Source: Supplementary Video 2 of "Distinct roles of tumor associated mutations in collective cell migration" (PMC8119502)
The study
The authors plate human breast epithelial cells as roughly circular sheets surrounded by empty space on collagen IV-coated glass, film the sheet edges without any scratch or barrier removal, and measure movement from the images by particle image velocimetry. They ask how defined oncogenic mutations affect the way a sheet migrates.

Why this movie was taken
It compares four lines of one genetically defined model. Panels from left to right, labelled in the frames: MCF10A ("10A", non-tumorigenic control), PTEN-/- (PTEN deleted), KRas (overexpressing activated KRas G12V) and KRas/PTEN-/- (both changes). All four lines carry LifeAct-GFP, but the movie is greyscale phase contrast with no fluorescence shown. Each panel shows part of a sheet at the top and empty space below. Cells are in normal culture medium with 5% horse serum. 10x objective, one image every 3 min for 12 h; clock HH:MM, 00:00 to 12:00. Scale bars 100 µm.

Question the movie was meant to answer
Do the sheet, its leading edge and the cells' movements differ among the four lines over 12 h, and if so how?

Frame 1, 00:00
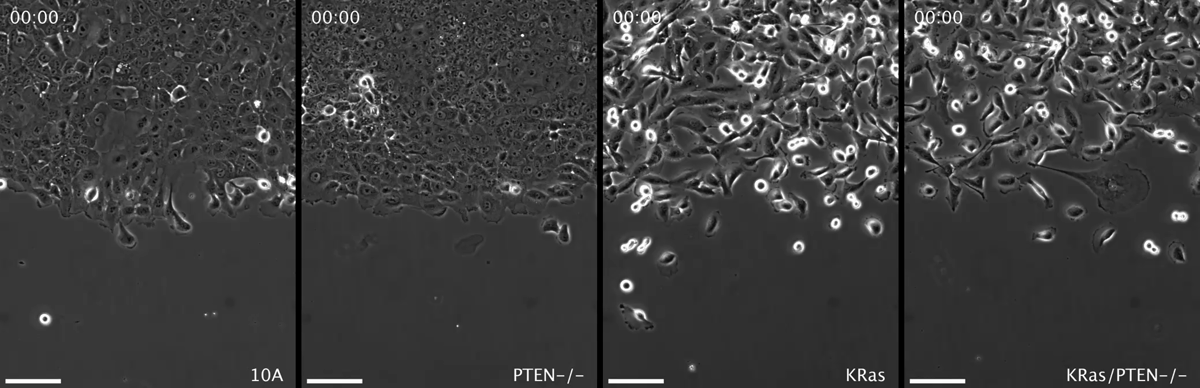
Human breast epithelial cells normally migrate as a sheet: cadherin junctions transmit force between neighbours, integrins grip the collagen IV, and actin-driven lamellipodia at the free edge pull into empty space while followers move with them. PTEN removes the PIP3 made by PI3K, so its loss should boost Akt signalling and perhaps protrusion and survival. KRas G12V stays GTP-bound and drives ERK and PI3K signalling, which in other epithelia often weakens junctions and increases motility. With no wound made, the movie tests how each change, alone or combined, alters advance of the edge and coordination behind it.

The genotypes already differ at time zero. The 10A cells form a continuous, flat epithelium whose uneven margin has a few cells reaching outward. PTEN-/- cells are also confluent, look more tightly packed, and hold a fairly even front with only a few cells ahead of it. Both KRas lines have largely lost this cobblestone order: their cells are spindle-shaped, separated by bare substrate, and scattered beyond a ragged margin. Many are rounded and phase-bright, so they are weakly spread, dividing or dying; one frame cannot say which. In KRas/PTEN-/-, one exceptionally large, flattened cell spreads a broad lamella at the edge. Cohesion is visible here; speed and direction are not yet.

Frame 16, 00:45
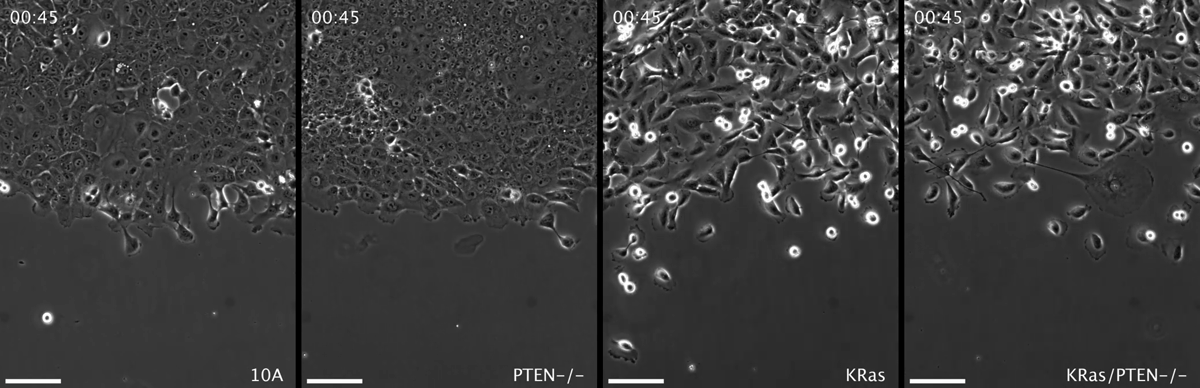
Many of the rounded KRas cells turn out to be dividing. Several single spheres pinch into touching pairs within minutes, both inside the sheet and at its margin, as expected when mitotic cells loosen their adhesions, round up and complete cytokinesis. A pair beyond the edge begins to flatten again by 00:45, so these daughters are viable. Rounded cells that have not split could still be mitotic, weakly attached or dying. Paired cells in KRas/PTEN-/- suggest division there too.

Motility is also individual in KRas. The farthest cell crawls roughly 50 µm outward, about 1 µm/min, while another separated cell stretches, turns and shortens with little net progress, probably because its protrusions are not stably polarized. KRas/PTEN-/- cells shift in different directions around the nearly stationary giant cell.

10A and PTEN-/- cells stay joined while their fronts move out by roughly 10-20 µm. Some 10A edge cells extend outward, and two joined PTEN-/- cells just ahead of their sheet draw apart on a thinning bridge. This interval is too short to rank their speeds.

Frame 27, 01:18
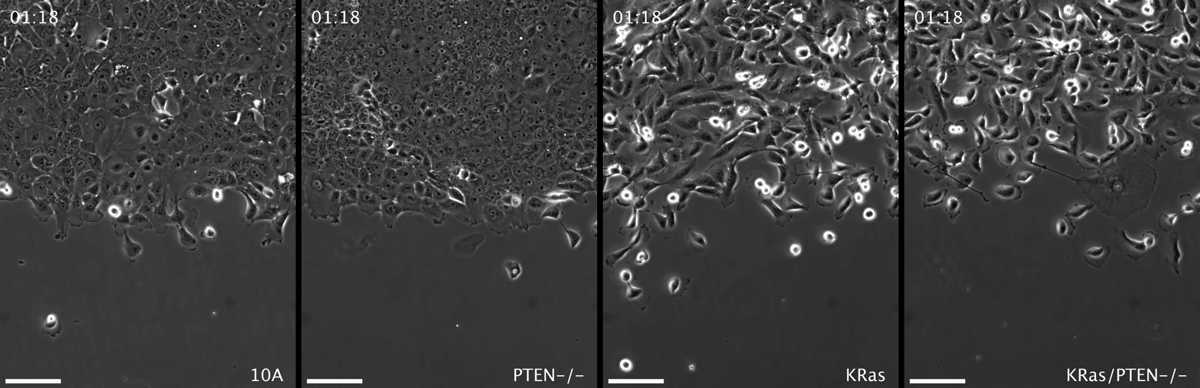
Division turns out to be part of the behaviour of the control line too, so it is not a KRas trait. The isolated 10A cell ahead of its sheet elongates at about 00:51 and is a pair by 00:57; by 01:18 one daughter is spreading while its sister is still round. Other 10A margin cells round up, probably to enter mitosis. One that had reached far outward draws in its tail by 01:15 and ends up rounded outside the margin, so even control cells can come loose.

In KRas, a marginal sphere splits by about 00:57, but its daughters only begin to respread around 01:18, so rebuilding adhesions takes longer than cytokinesis. The farthest KRas crawler has stopped and rounded, perhaps for mitosis, though loss of adhesion would look similar. An outlying rounded KRas/PTEN-/- cell flattens again, while the giant cell barely moves.

A lone PTEN-/- cell enters the gap and covers well over 100 µm toward the sheet in about 20 minutes. That is unusually fast for epithelial crawling, so it is probably loosely attached and drifting. The 10A and PTEN-/- sheets themselves stay joined and their fronts move out by just under 10 µm.

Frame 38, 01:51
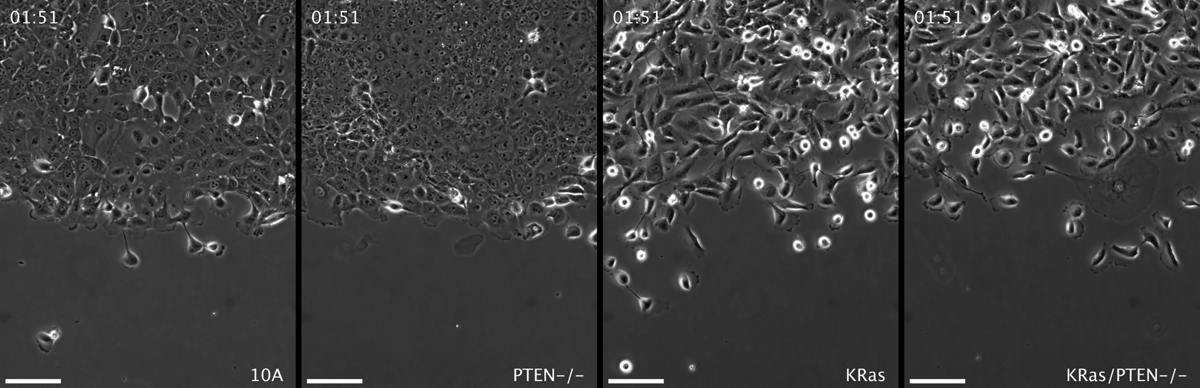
The two KRas lines keep cycling cells between crawling and rounding, and this interrupts their advance. Several marginal KRas spindles retract into phase-bright spheres, some leaving thin tails, within about 15-30 minutes. Pre-mitotic adhesion loss would explain this, but cleavage is not yet visible in most of them. The farthest KRas cell stays round and undivided, so its fate remains open. In KRas/PTEN-/-, a touching pair regrows a ruffled fringe while another spindle rounds up. Two outlying cells meet and stay in contact, so they can still touch, though phase contrast cannot show whether junctions form.

At the 10A margin, two spheres divide around 01:24-01:30 and their daughters flatten by 01:51. A protruding 10A cell moves only about 10-15 µm outward as its rear narrows into a thin tether to the sheet.

The fast lone PTEN-/- cell appears to reach its sheet by 01:24 and stops there, which fits a drifting cell caught by adhesion. Both cohesive fronts creep outward by less than 10 µm.

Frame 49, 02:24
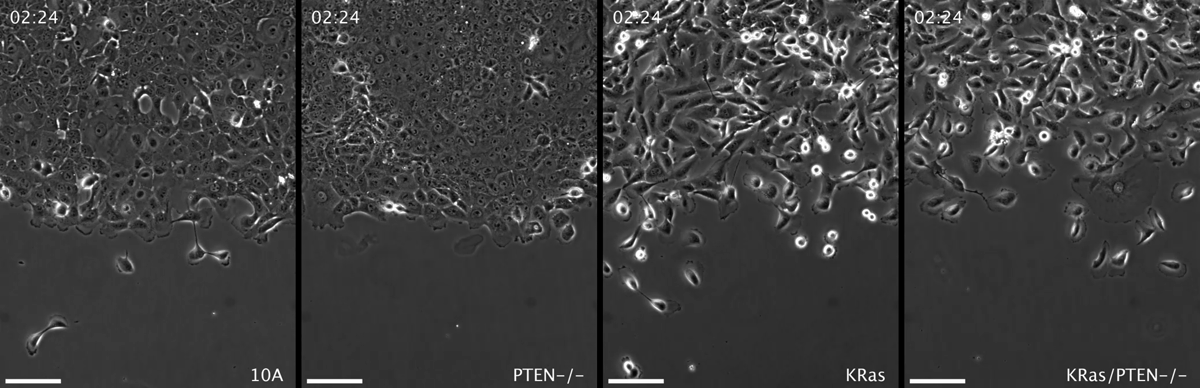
Mitosis now explains the farthest KRas cell. Round since about 01:15, it elongates at 02:03, is a pair by 02:06, and its daughters are respreading by 02:24, so its halt was for division rather than failed adhesion. Another KRas sphere at the margin cleaves at 02:06-02:12, but its daughters are still round. A KRas/PTEN-/- sphere divides by 02:24, and a PTEN-/- edge cell cleaves at 02:12-02:18 while staying in the front.

The KRas/PTEN-/- giant cell lets go of the sheet at one point: the long tail that tied it to the margin snaps free between 02:03 and 02:06 and shortens, while its nucleus and broad lamella hold still. The tail was probably under tension and its anchorage failed.

Not every rounded cell divides. Two KRas/PTEN-/- spheres come together and from about 02:06 become an irregular, blebbing cluster that persists to 02:24. Apoptosis would do this, though strong cortical blebbing without death is possible.

In 10A, the tethered cell loses its tether between 02:15 and 02:18, another control cell to detach. The isolated daughters pull in opposite directions but stay joined by a stretched bridge. Both cohesive fronts gain only about 5 µm.

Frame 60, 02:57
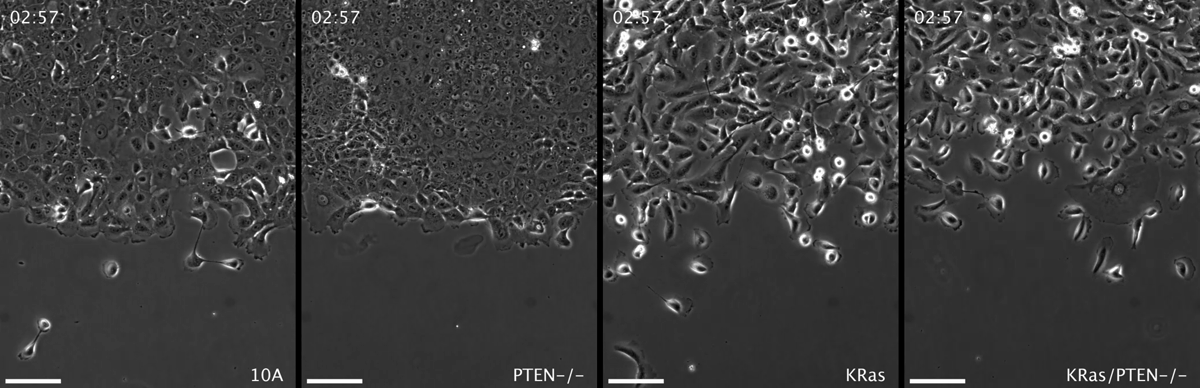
Tension within the 10A sheet now outweighs adhesion in one place. A gap opens among flat cells just behind the margin around 02:30-02:36, widens quickly, and is a rounded square roughly 45 µm across by 02:57. Its steady widening and smooth, taut rim suggest that neighbours pulled apart and their borders are still retracting, although a fluid-filled blister could look similar. Nearby, a margin cell pushes a ruffled lamella about 30 µm outward, so protrusion at the front may add to that tension. Another 10A margin cell divides around 02:42, and the bridged daughters remain linked as one rounds up.

The PTEN-/- daughters at the edge respread along it rather than outward, and the margin there stays smooth and continuous. This fits strong lateral adhesion, perhaps with an actin cable, while the front as a whole gains about 5 µm.

In KRas, one daughter of the farthest cell spreads into a broad crescent within about 15 minutes, so motility returns soon after division. The KRas/PTEN-/- blebbing cluster partly separates into distinct spheres, which makes death of the whole cluster less certain. The outliers there mostly reorient around the stationary giant cell.

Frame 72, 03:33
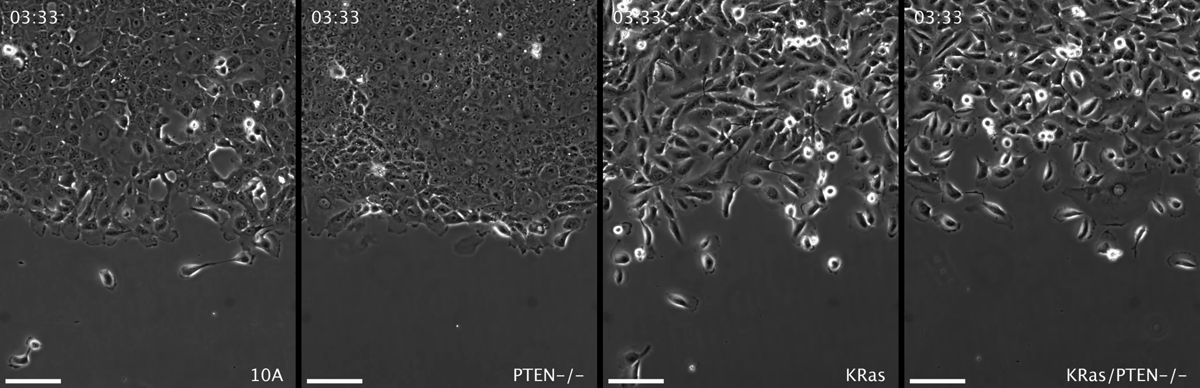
Death now looks likely for one KRas/PTEN-/- cell at the outer front. It rounds by 03:03, then blebs irregularly from 03:09 to 03:33 without splitting or respreading, which fits apoptosis. Its touching neighbour meanwhile changes from a spindle into a fan, with its lamella facing the giant cell, so polarity there is not simply outward. Another sphere in this line cleaves by 03:03-03:09, yet its daughters are still round 25 minutes later.

The farthest KRas daughter loses its crescent lamella within about 12 minutes and becomes a narrow, branched spindle, so its polarity is short-lived.

The 10A gap widens to about 50 µm by 03:24 and then becomes more polygonal, as expected if several neighbours pull on its rim. A second, smaller opening appears behind the middle of the margin from about 03:06-03:15, so the strain is not confined to one spot. A cell ahead of the sheet lets go of one tether by 03:09 but stays linked to another marginal cell. The bridged daughters draw closer together.

In PTEN-/-, a small floating particle crosses the gap and passes over the sheet, supporting passive drift for the earlier lone cell. Its front gains about 8 µm.

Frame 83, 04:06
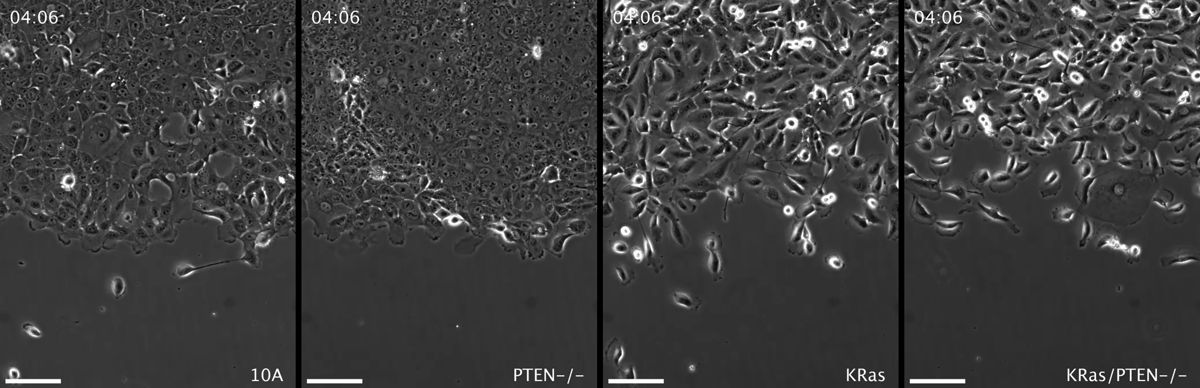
The KRas/PTEN-/- line shows both how quickly division finishes and how slowly movement returns. Two rounded cells near its margin cleave around 03:45-03:54, and their daughters are still phase-bright at 04:06. One of these belonged to the earlier blebbing cluster: it had become a clean sphere before it split, so its blebbing was not death. The pair that divided by 03:09 only begins to regrow a ruffled fringe around 03:39-03:48, so rebuilding adhesions takes more than half an hour here. At the outer front, the other blebbing cell becomes an elongated, lumpy mass, still consistent with apoptosis though not proof. A spindle beside it rounds up from 04:00. The giant cell stays put as smaller neighbours reorient around it.

In 10A, the isolated daughters part between 03:54 and 04:00, so abscission has probably finished. The cell ahead of the sheet hangs on a thin tether roughly 65 µm long without moving far, so its link to the margin resists its outward pull. The first gap begins to fill from one side by 04:06, while the second has widened to about 40 µm. Another cell rounds behind the margin by 03:45 but has not divided.

PTEN-/- keeps its continuous edge and gains about 9 µm. In KRas, the farthest daughter turns sideways rather than outward, and two separate outliers meet and touch by about 04:00.

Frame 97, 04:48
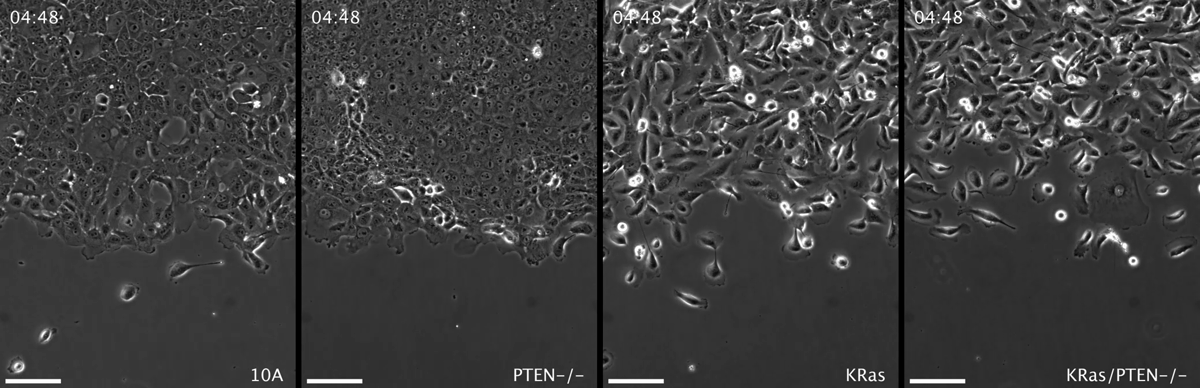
Mitosis in the KRas line can now be timed. A spread cell behind the margin rounds up by 04:21 and is only starting to elongate, probably entering anaphase, at 04:48. Another rounded cell cleaves by 04:33, and a marginal sphere by about 04:27. Their daughters are still phase-bright at 04:48, so rounding plus division takes these cells out of migration for well over half an hour. In 10A, by contrast, the cell that rounded behind the margin divides around 04:21 and is largely flat by 04:48. Stronger adhesion or neighbour contact may speed that respreading.

One KRas cell deeper in the sheet contracts by 04:21, then becomes irregular and blebbed without splitting, so apoptosis is likely. At the front, the two KRas outliers that met by about 04:00 pull apart again on a thinning strand, and one spreads a lamella back toward the sheet. They arrived separately, so the strand is a stretched contact rather than a cytokinetic bridge, and their adhesion is brief.

The 10A outlier's tether comes free of the margin by 04:24 and shortens, but its body barely advances. The first gap behind that margin fades as a thin lamella covers it, while the second stays open. PTEN-/- keeps its cohesive edge and gains about 10 µm, and the KRas/PTEN-/- giant cell stays put while nearby cells round up.

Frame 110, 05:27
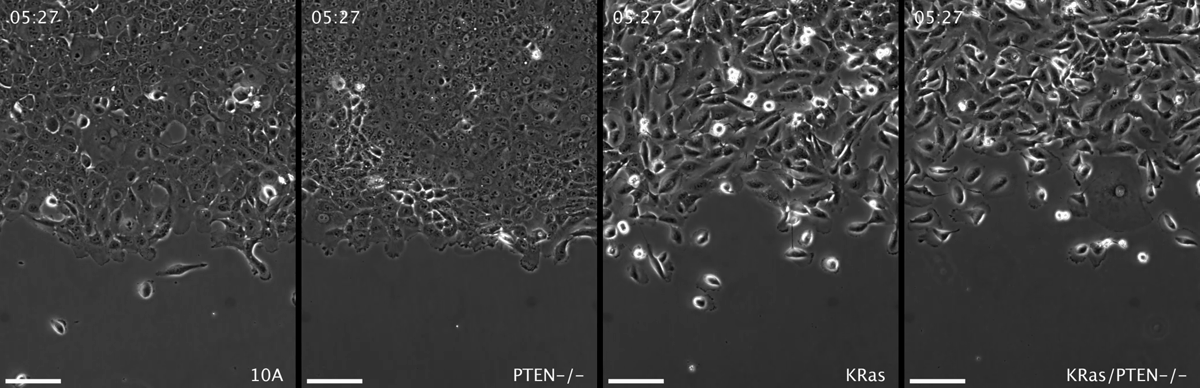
Division and crawling still alternate in KRas/PTEN-/-. A sphere just outside the giant cell, round throughout, elongates by 05:21 and is a touching pair by 05:27, so it had been in mitosis. Deeper in that sheet, a bright cell darkens and spreads between 05:06 and 05:15. A long outlying spindle pulls in its tail by about 05:06 and becomes a compact, ruffled cell: its rear contracts, but the body gains little ground. The giant cell stays anchored, and the lumpy outer mass neither respreads nor disperses but stays pressed against its spread neighbour.

In KRas, the strand between the two outliers breaks between 04:57 and 05:06 and both become separate, compact cells, so their contact lasted only about an hour.

The isolated 10A cells crawl roughly 30 µm, sideways or partly back toward the sheet, so controls are motile alone but lack a steady outward direction without neighbours. Two more 10A cells round up near the margin, probably for mitosis, and a new opening forms beside one of them from about 05:06, as if its rounding pulled on a weak contact. An edge cell bends outward into a hook. PTEN-/- extends one small marginal lobe while its joined front gains about 6 µm.

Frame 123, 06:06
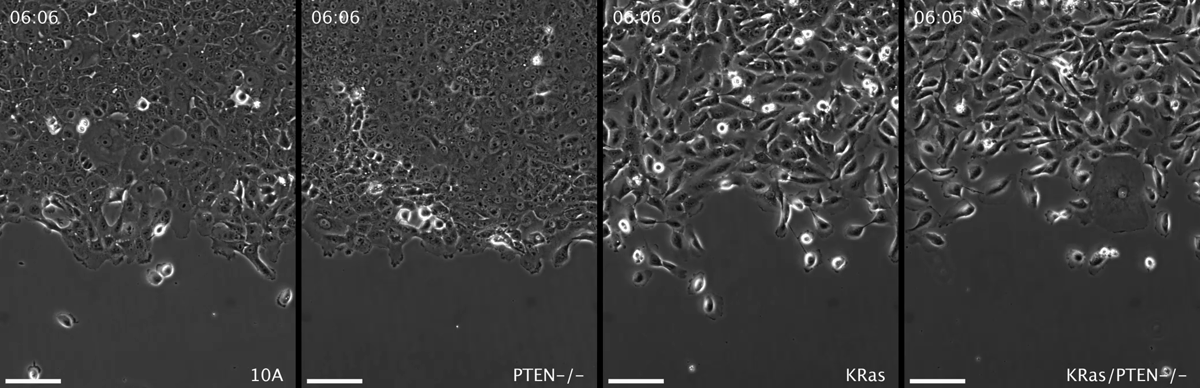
Several neighbouring PTEN-/- cells are rounding up together in one patch behind the margin. Mostly after 05:39 they change from polygons with bright borders to rounded bodies with thick halos, and three are nearly spherical by 06:06. Clean rounding fits entry into mitosis, although none has cleaved yet and local contraction or early extrusion would look similar. As they round, a small opening appears between them from about 05:39-05:45 and widens, so shrinking cell bases probably strain their contacts. At the edge, a marginal lobe reaches roughly 20 µm outward and the joined front gains about 10 µm, so the opening does not break the advance.

In 10A, a marginal sphere cleaves around 05:48 and its daughters are darkening and flattening by 05:54, again quickly. A second rounded cell, beside the newest opening, divides at about the same time, and yet another opening forms in the middle of the margin by 05:57. The hooked edge cell straightens outward while staying attached. Ahead of the sheet, the long spindle shortens and meets its rounded neighbour by about 05:54, and they stay touching.

The KRas/PTEN-/- pair that divided by 05:27 puts out ruffled extensions by 06:06, matching the slow respreading seen earlier. The farthest KRas cells change shape with little net gain.

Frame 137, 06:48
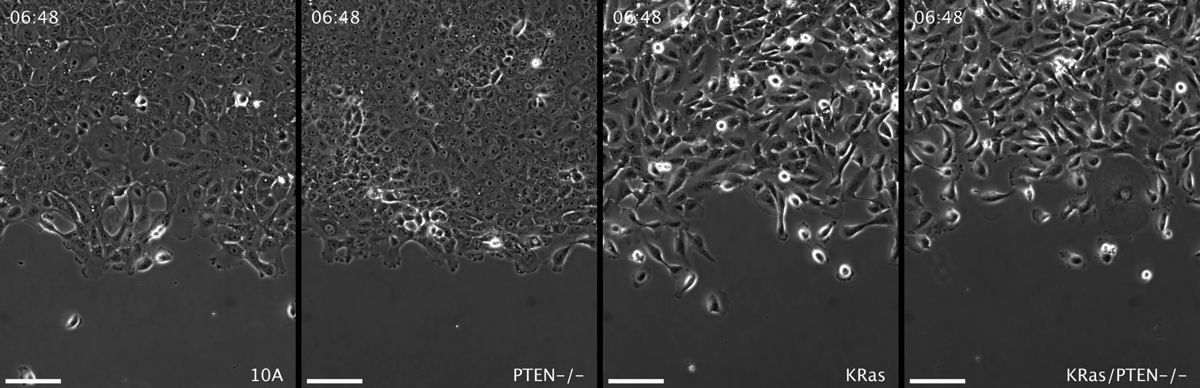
The PTEN-/- patch behind the margin was dividing. Two of its rounded neighbours show separating dark chromosome masses at 06:12-06:15 and are daughter pairs by 06:18-06:24; a third sphere splits at 06:30-06:36. The daughters lose most of their halos and return toward polygons, and the opening between them shrinks by 06:48, so the sheet loosens locally during mitosis and then reseals. Cells deeper in gain bright borders from about 06:27, perhaps for the same reason. The scalloped edge stays joined and gains about 8 µm.

In 10A, two rounded cells behind the margin divide and darken by about 06:21, again quickly. Openings among stretched margin cells persist, consistent with pulling between neighbours. The two touching outliers reach the margin by 06:48, so separated control cells can return to the sheet.

KRas cells still alternate between shapes: one outlier releases its long tail by 06:27 and becomes compact, while a spindle inside the sheet rounds within about 10 minutes, probably entering mitosis.

In KRas/PTEN-/-, the lumps of the probably dead outer cell gather on top of their spread neighbour, which may be engulfing them. A lone cell travels about 250 µm toward the front in 40 minutes and seems to stop beside the giant cell. That speed suggests drift and recapture, not crawling.

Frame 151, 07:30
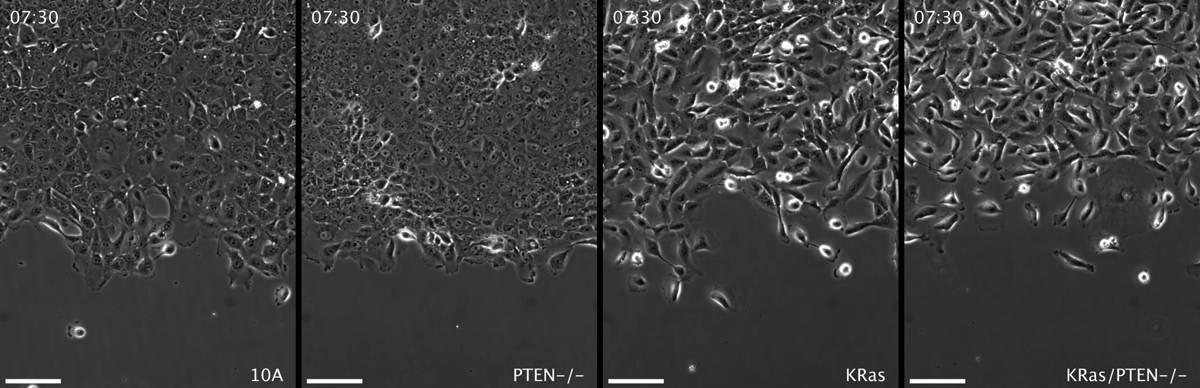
Cell-cycle timing in the KRas line is variable, as three divisions show. A sphere deep in the sheet elongates at 07:03, is a pair by 07:09, and its daughters darken and spread by 07:24, within about 15 minutes. Another sphere cleaves by 07:03, yet its daughters stay round at 07:30; a third, near the margin, splits only at 07:24-07:30. So slow respreading is not a fixed KRas property; local adhesion or neighbour contact may set it. Ahead of the margin, one spindle rounds up by 07:15, perhaps for mitosis, while its rounded neighbour re-extends into a spindle.

In KRas/PTEN-/-, a compact outlier beside the lumpy mass elongates by about 07:03 but gains little ground, and the giant cell stays put.

The isolated 10A cell rounds up by 07:24-07:30 without cleaving, which could mean mitosis or simply weak spreading. In PTEN-/-, a bright-bordered cell deep in the sheet splits into two by about 07:06, and the daughters near the margin keep flattening, so bright patches in this line again mark division. One marginal lobe advances roughly 20 µm while the front stays joined.

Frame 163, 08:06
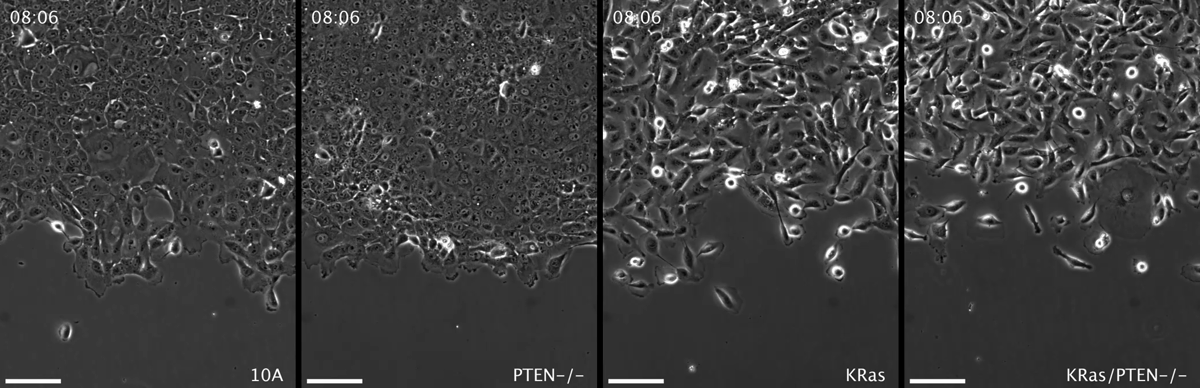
Rounding without division now stands out in the control line. The isolated 10A cell shifts roughly 20 µm sideways and becomes a compact oval without cleaving, so weak spreading explains its shape better than mitosis. A rounded 10A cell behind the margin does become a pair around 08:00-08:06. Another outlying 10A cell elongates and meets a reaching marginal lobe by about 07:54, again suggesting that separated control cells can rejoin the sheet.

In KRas/PTEN-/-, a spread cell behind the margin rounds within about ten minutes, by 07:48, and is still undivided at 08:06, probably in mitosis. A long edge spindle shortens into a bright, compact body, while the giant cell stays put.

In KRas, a thin strand between marginal cells parts around 07:42 and a nearby cell forms a small fan, so these contacts yield readily. An outlying spindle also rounds up.

In PTEN-/-, the earlier daughters have mostly flattened, and a cell beside them just behind the edge rounds by about 07:45 and begins to cleave at 08:06. The front stays joined and gains about 9 µm, so divisions this close to it do not stop it.

